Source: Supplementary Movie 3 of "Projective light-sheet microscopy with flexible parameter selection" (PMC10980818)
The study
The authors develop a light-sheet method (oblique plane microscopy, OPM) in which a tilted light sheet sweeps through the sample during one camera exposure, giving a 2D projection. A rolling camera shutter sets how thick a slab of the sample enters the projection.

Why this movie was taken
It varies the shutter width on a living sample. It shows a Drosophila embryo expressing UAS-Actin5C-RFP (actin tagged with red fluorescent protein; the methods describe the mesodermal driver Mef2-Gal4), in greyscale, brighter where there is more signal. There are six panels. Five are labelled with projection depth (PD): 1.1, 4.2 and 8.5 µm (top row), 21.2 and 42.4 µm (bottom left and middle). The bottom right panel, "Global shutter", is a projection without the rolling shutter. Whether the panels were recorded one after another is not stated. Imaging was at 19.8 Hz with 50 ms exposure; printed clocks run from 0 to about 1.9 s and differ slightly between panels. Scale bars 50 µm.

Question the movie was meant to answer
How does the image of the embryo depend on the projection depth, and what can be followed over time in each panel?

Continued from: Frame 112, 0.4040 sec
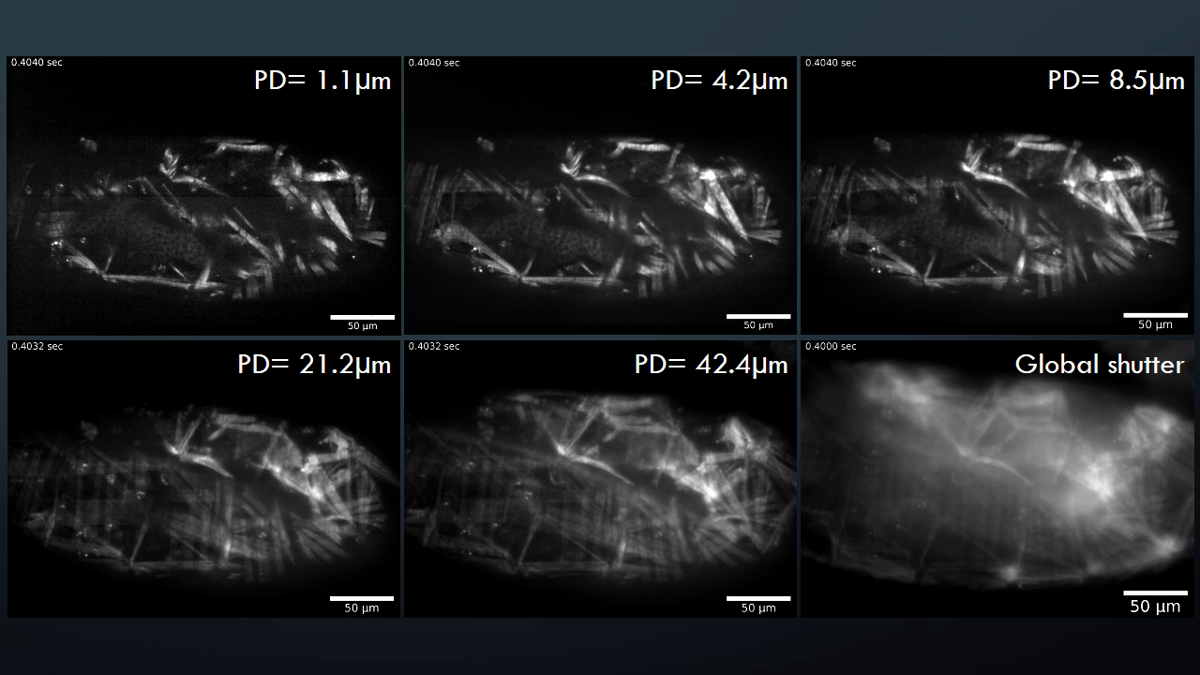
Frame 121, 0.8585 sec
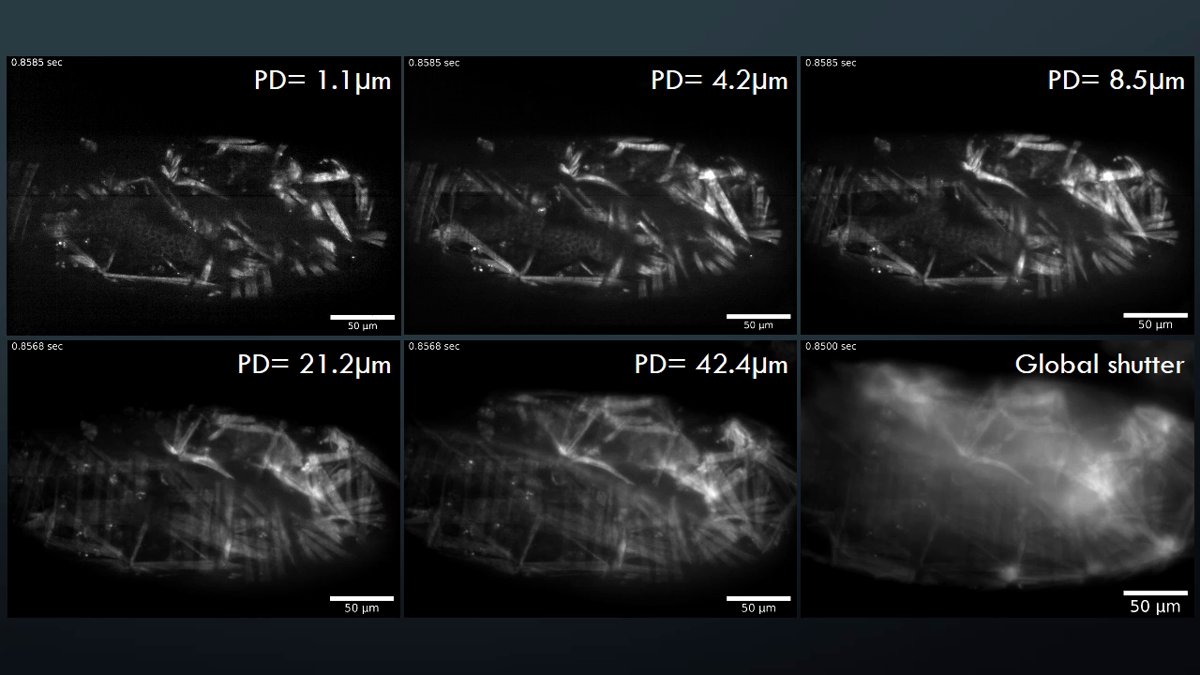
The trunk muscles are contracting in this replay, with the rear leading. In the 1.1 µm slab the rear fibres have moved about 7 µm headward, but the junction ahead of them has hardly moved, so the shortening is concentrated behind it, where the wall loses roughly 5 µm. The long lower strap and the curved strap from the fan have each lost about a tenth of their length, whereas the presumed head tip stays within about 1 µm.

A whole-embryo sinking or a jump in slab position would shift everything alike, and soft tissue pressing on the wall should stretch the straps rather than shorten them. Active shortening therefore fits best. The hazy, striped patch at the rear weakens because moving wall passes through the slab. The inner mesh keeps its pattern and shifts only 1–2 µm. The fan in the 21.2 µm slab changes little, since that panel records a quieter moment.

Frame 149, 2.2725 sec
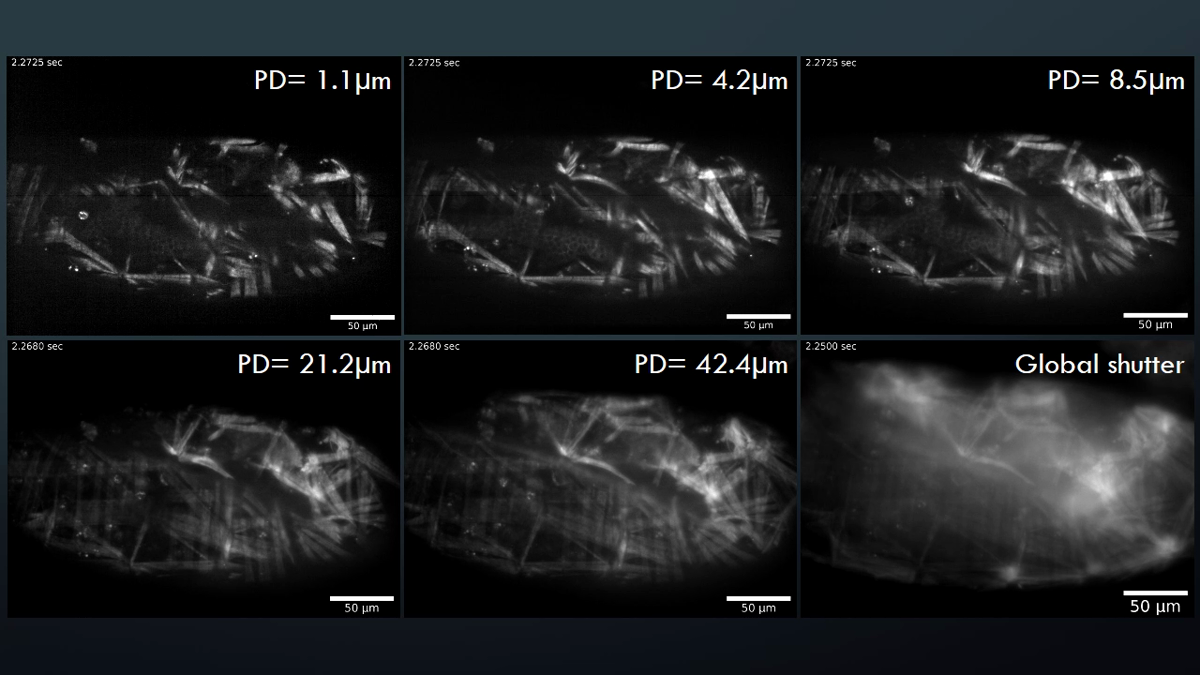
The middle of the trunk contracts and is hauled toward the presumed head. In this replay of the 1.1 µm panel, marks along the long lower strap draw together smoothly, so the fibre itself shortens rather than being cut differently by the slab. It reaches its shortest, about 20% below the start, near 1.5 s and stays there, while the wall behind it is already lengthening. The thinning diagonal strap and the sharper strap at the rear are wall tissue carried through the slab.

The ring-like body starts as a faint spot by about 0.8 s, is complete by 1.6–1.9 s, and travels headward with the wall around it, which fits passive carriage. The paired spots arrive by about 1.8–2.0 s. I cannot find the ring-like body at the matching site in the 4.2 or 8.5 µm panels, as expected if the panels were recorded at different times. The body that enters the 8.5 µm slab by 1.4 s is then another cell or vesicle, and because the rear wall there is still, it probably moved with fluid or gut rather than with muscle.

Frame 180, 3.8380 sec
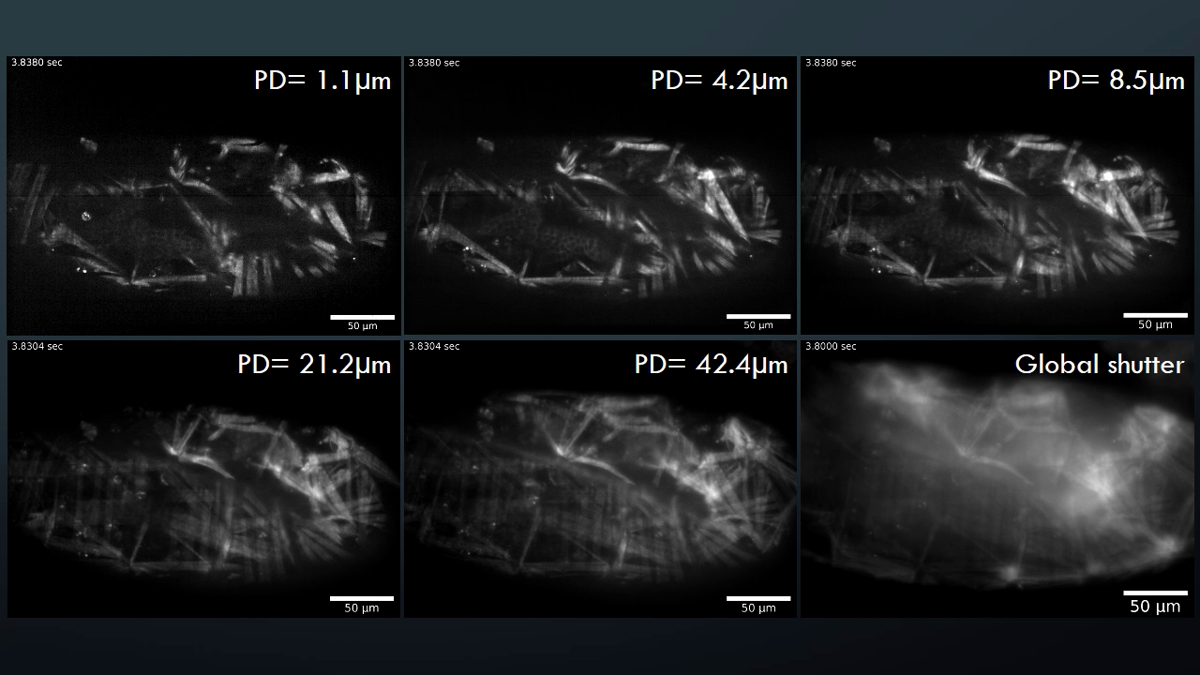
The wave of shortening advances to the next stretch of lower wall. In this replay of the 1.1 µm slab, the front end of the long lower strap moves headward continuously from about 1.6 s, and the parallel fibre row ahead of it hardly shifts, so the wall between them is squeezed to about 35 µm by 3.8 s. The oblique piece fades and the row lengthens between 2.8 and 3.1 s because this bunched wall crosses the slab quickly, not because the tissue jumps. The long strap meanwhile lengthens again by several micrometres, as relaxing muscle behind a wave should.

The presumed head muscles move only a few micrometres and the tip about 1 µm, so the front remains an anchor. The fan's shared point reaches its furthest headward position, about 8 µm, near 3.3 s. Lasting shortening over seconds is not expected of a heartbeat or a single brief twitch. The ring-like body creeps only 2–3 µm, consistent with carriage in wall or gut that has almost stopped moving.

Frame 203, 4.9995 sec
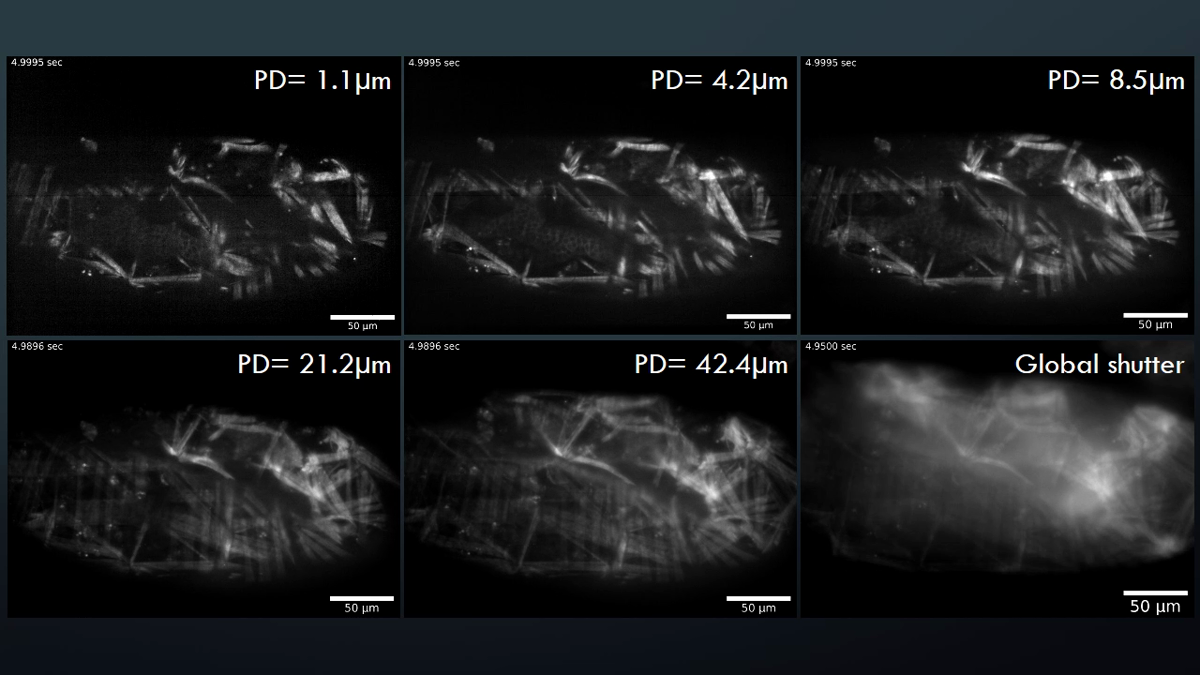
The mid-trunk wall relaxes while the rear wall is pulled again. In this replay of the 1.1 µm slab, the front end of the long lower strap drifts back and the wall ahead of it regains about 4 µm, which breaks up the parallel row and leaves a cluster of fibre ends. Separately, the rear fibres and the ring-like body move about 3.5 µm headward between 4.0 and 4.2 s, then the ring fades.

These two regions move in opposite directions at nearly the same time, so they do not share one shift of the embryo or the slab; relaxation in one segment and contraction in another fit better. The fan's shared point stays about 7 µm headward of its start, so some muscles still hold the trunk short. In the 42.4 µm slab, rear fibres have moved back close to their starting places, another sign that each panel caught its own movement. The lower wall lost from the global-shutter panel in the last exposure remains in the other panels, so those muscles have not moved away.

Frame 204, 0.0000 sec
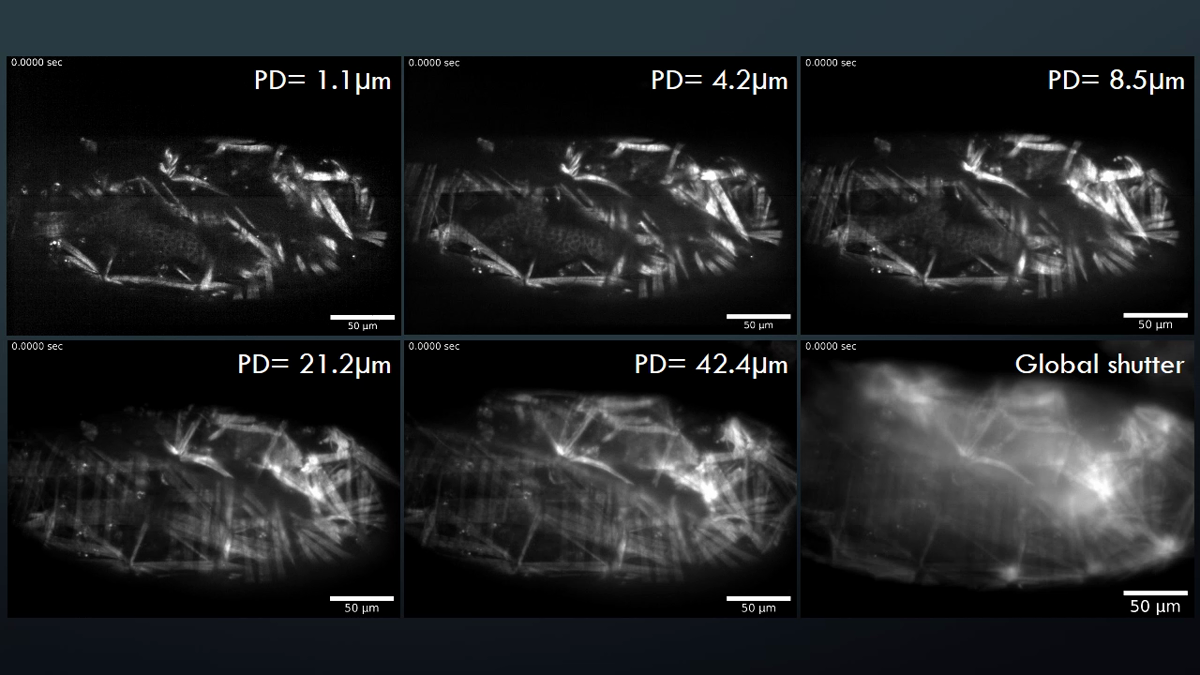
The clock has reset again, so the apparent return of the trunk to its full length is a replay, not relaxation. The start-to-end comparison shows which panels caught strong movement. In the 1.1 µm slab the rear wall ends about 20 µm closer to the presumed head. In the 4.2 µm slab it slides up to about 11 µm the other way and returns by half, as a trunk lengthening after a contraction would. The 8.5 and 21.2 µm slabs hold most fibres within 2 µm, apart from local shifts of 4–5 µm in the 8.5 µm slab beside the presumed head muscles. The 42.4 µm slab shows an excursion of about 4–5 µm at the rear.

These differences reflect different moments in one embryo's activity, not different sensitivity: the movement in the 1.1 µm panel lies within the image plane and would be obvious in any of the slabs. Dimming without a general loss of fibres again fits bleaching, and the lower wall reappears in the global-shutter panel simply because the movie restarts.

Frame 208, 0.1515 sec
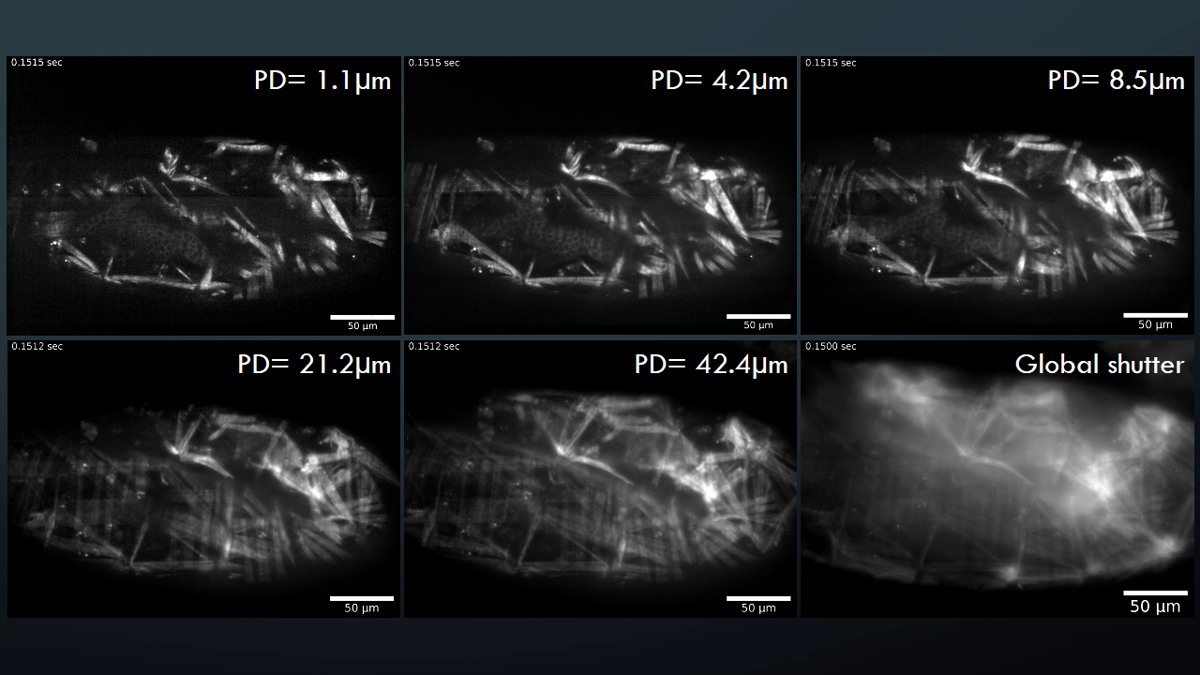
The muscles are at rest in this third pass through the first 0.15 s, and because it is a replay it adds no independent evidence. The strap fan keeps its lengths and angles in the 21.2 and 42.4 µm slabs and can be recognised through the haze of the global-shutter panel. The same fibre pieces and inner mesh persist in the three thin slabs, with shifts of about 1 µm or less.

The sampling is fast enough for the contraction that follows. In newly hatched larvae a crawling wave lasts about 1.4 s and each segment stays contracted for roughly 0.4 of it (PMC3616270), and embryonic waves are slower still (PMC3631234). Exposures every 50 ms should therefore resolve a wave as smooth sliding over many frames. A quiet start of three exposures mainly fixes the resting lengths; it cannot separate relaxed fibres from steadily tensed ones.

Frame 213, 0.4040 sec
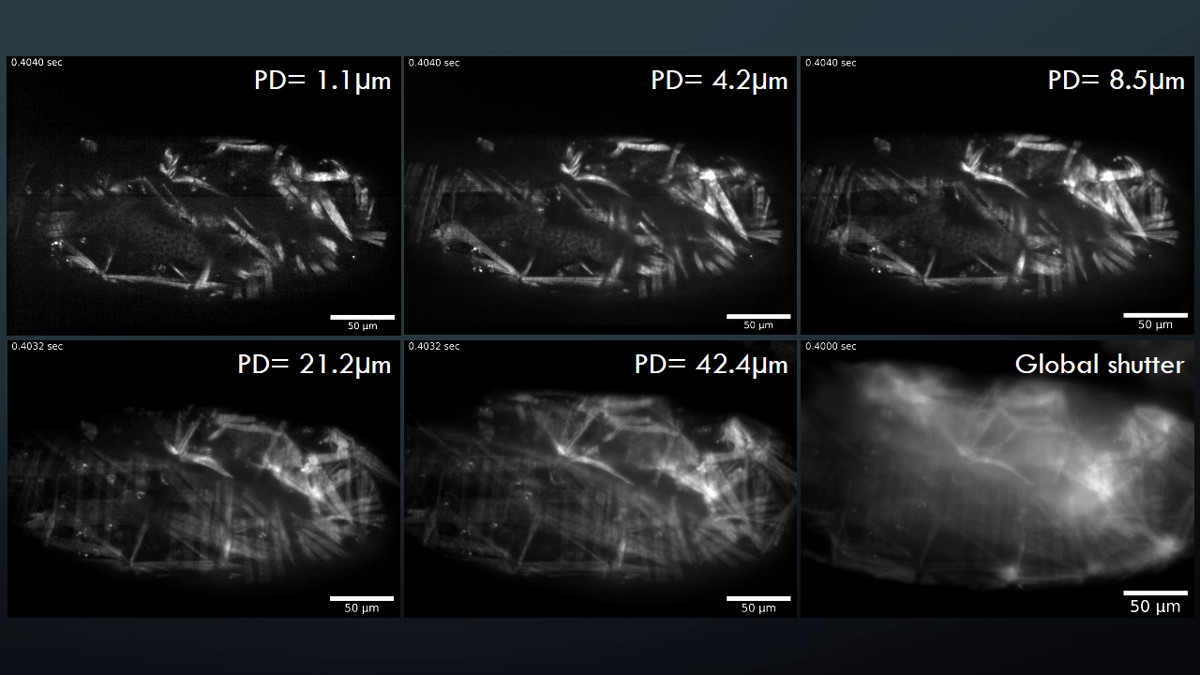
The first sign of contraction is visible at 0.40 s in this third replay, though only in some muscles. From the bright shared point, probably an attachment site, one strap runs toward the presumed head in a gentle curve. In the 1.1 µm slab its front end has been drawn about 1.5 µm back toward that point, so the strap is already slightly shorter while the point itself has hardly moved. At the same clock time the strap keeps its length in the 4.2 µm slab and changes by about 1 µm in the 42.4 µm slab, close to what can be measured.

The curve could mean low tension at the start, or simply a fibre following the rounded body wall. A small shortening without straightening favours the second reading, but weakly. The mesh in the 1.1 and 4.2 µm slabs shifts by about 1 µm or less, so if it is visceral muscle, the body wall begins to move first.

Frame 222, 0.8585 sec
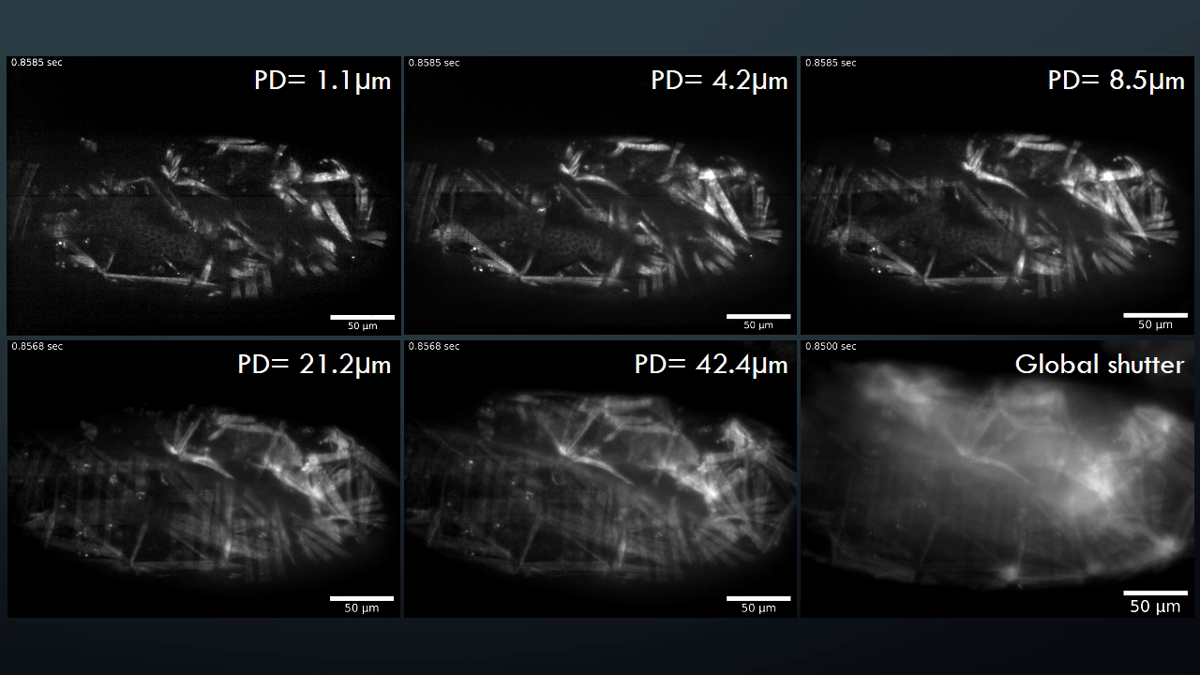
The trunk is contracting in the 1.1 µm slab: in this third replay the rear fibres move from about 2 to 7 µm headward over this 0.45 s, and the wavering rear end of the lower strap and the striped patch beside it are wall sliding through the slab. The presumed head tip keeps its place.

The small round bodies scattered through the rear trunk give a comparison between panels. In the 42.4 µm slab they move about 2 µm headward together with the rear fibres, so they are carried with the tissue. In the 21.2 µm slab, where the wall is still, most move 1 µm or less, but one creeps about 1.4 µm on its own. If they are hemocytes, most are probably attached or lying in still fluid, as many embryonic hemocytes are known to be tissue-bound, while the exception may lie in moving hemolymph or against the gut.

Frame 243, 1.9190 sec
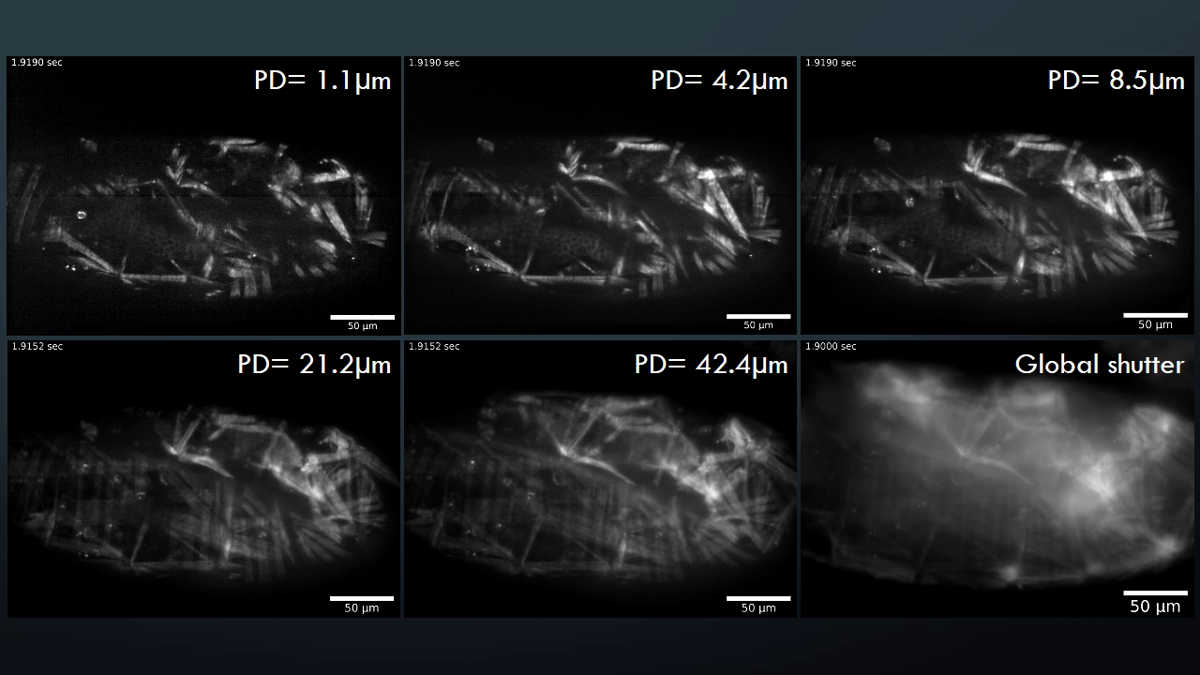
The mid-trunk muscles contract and draw the rear trunk toward the presumed head. In this third replay the junction behind the long lower strap moves about 11 µm between 0.86 and 1.92 s in the 1.1 µm slab. The strap shortens to about 49 µm, and the curved strap from the fan to about 41 µm. The inner mesh keeps its pattern and stays within a few micrometres, so the wall slides over the tissue inside.

Round bodies enter at the same time. In the 1.1 µm slab a spot visible by about 0.8 s grows into a ring about 8 µm across and moves roughly 5 µm headward, close to the 5–7 µm covered by the nearby wall, so carriage by tissue explains it. The paired spots appear only at about 1.8 s. In the 8.5 µm slab another body enters between about 1.2 and 1.4 s while the fibres around it keep their places, so that one probably moved on its own, carried by fluid or gut. Crawling hemocytes are known to move only micrometres per minute, far too slow for either arrival.

